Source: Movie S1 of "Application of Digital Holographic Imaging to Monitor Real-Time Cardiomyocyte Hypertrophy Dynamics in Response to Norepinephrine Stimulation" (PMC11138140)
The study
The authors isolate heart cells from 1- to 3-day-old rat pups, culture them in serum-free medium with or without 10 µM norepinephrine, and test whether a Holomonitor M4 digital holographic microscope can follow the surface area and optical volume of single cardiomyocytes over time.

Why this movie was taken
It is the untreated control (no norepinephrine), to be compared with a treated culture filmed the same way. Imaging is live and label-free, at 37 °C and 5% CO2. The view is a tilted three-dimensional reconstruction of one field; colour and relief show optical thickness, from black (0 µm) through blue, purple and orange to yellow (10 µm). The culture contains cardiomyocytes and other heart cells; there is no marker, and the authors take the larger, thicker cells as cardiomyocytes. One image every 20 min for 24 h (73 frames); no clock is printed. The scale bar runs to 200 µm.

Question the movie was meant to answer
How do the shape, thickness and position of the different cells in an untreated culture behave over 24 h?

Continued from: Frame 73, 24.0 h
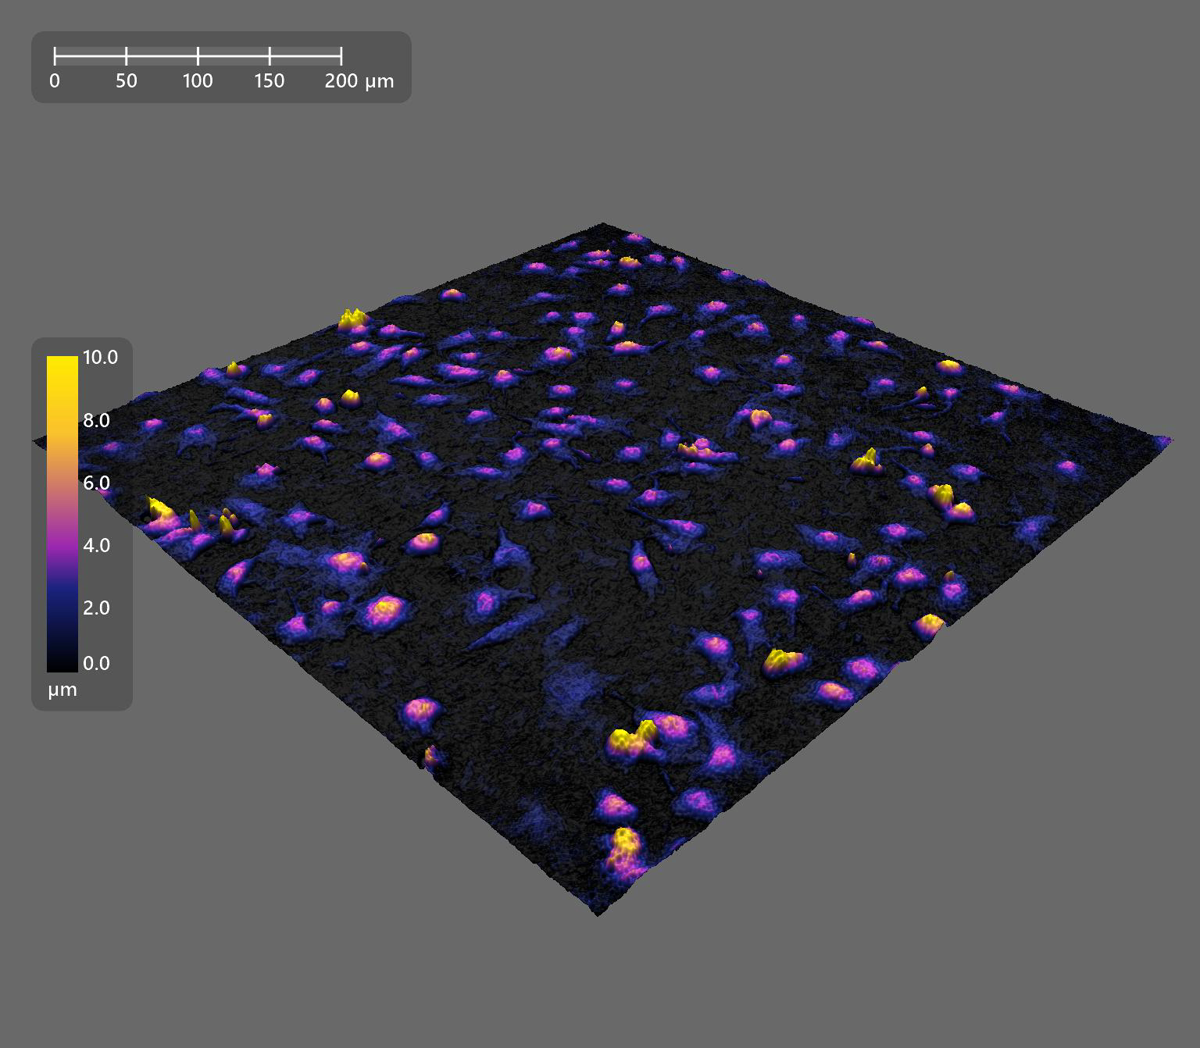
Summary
In this newborn rat heart culture, integrin adhesion, actin protrusion and actomyosin contraction probably set each cell's shape, and the balance keeps shifting without norepinephrine. At 0 h many thin cells, probably mostly fibroblasts, are spindles with long processes, some in chains. They spread, stretch and crawl within hours (a full crawling cycle by 2.7 h), but often withdraw or reverse. The share of clearly elongated cells (length over 2.5 times width) falls from about 39% in the first 2 h to 26% at 6–8 h and about 20% over the last hours.

Thick cells also change, in both directions. One near the corner rounds into a dome by 5.3 h, stays about 8–9 µm tall until about 17 h, then sinks to 5.5 µm. Its neighbour at the corner does the opposite, lowering from above 9 to about 6 µm by 9.3 h and standing near 9 µm again from 22.7 h. The thick pair stays near 10 µm and in contact, but turns at 8.0–8.3 h and ends slightly displaced.

One spindle hauls in a tethered dense body between about 14.7 and 17 h and has probably engulfed it by 18.0 h. A very thin cell, motile beside the central spindle since 1.3 h, probably divides between 22.3 and 23.0 h. The field remains populated and active at 24 h, with no general enlargement: the area thicker than 3 µm is about the same at the end as at the start.

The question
The movie answers this partly. It shows clearly that untreated cells keep reshaping: thin cells change outline and position most (0–2.7 h, 19.0–24.0 h), while several thick bodies persist, including the pair at 0, 5.3, 12.0, 19.0 and 24.0 h. Thickness changes both ways as cells round or spread, so height alone does not report growth. Thick cells are not fixed either, since the pair turns by 8.3 h.

The movie does not show which cells are cardiomyocytes, because there is no marker and beating cannot be resolved at 20 min intervals. Heights saturate at 10 µm, and no volumes are given. In the paper's second movie, elongated cells also become fewer, but later, its thickest cells are mostly lost, and the area thicker than 3 µm rises by about a fifth. One field each cannot show that norepinephrine causes these differences.

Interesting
1. A spindle draws in a tethered, probably dead cell (about 35 µm away until 14.3 h, against it by 17.3 h), which then merges with its outline by 18.0 h as the spindle's thick core grows from about 140 to 220 µm². This could be clearance of dead cells by a myofibroblast, which engulf dead cells in other work (PMC8306806), or by a macrophage. I am confident of the hauling and moderately confident of uptake. Annexin V, a pH-sensitive dye in the dying cells and lineage markers would test it; blocking myosin would test the pull.

2. A thin cell rounds, then gives two thin cells (22.3–23.0 h) that both stay spread and crawl apart to 24 h, although one ends against a neighbour's outline. Some cells, probably non-muscle, therefore still cycle without serum. Live histone imaging, or EdU with vimentin and troponin staining, would test it.

3. Long spindles and chains give way to shorter, more separate cells, mostly within the first 8 h. Mutual repulsion on contact, adaptation to serum-free medium or changing adhesion could explain this. The fall holds at two thickness cut-offs, but it comes from one tilted view and its cause is a guess. Tracking elongation and spacing across densities, serum levels and matrix coatings would separate these.

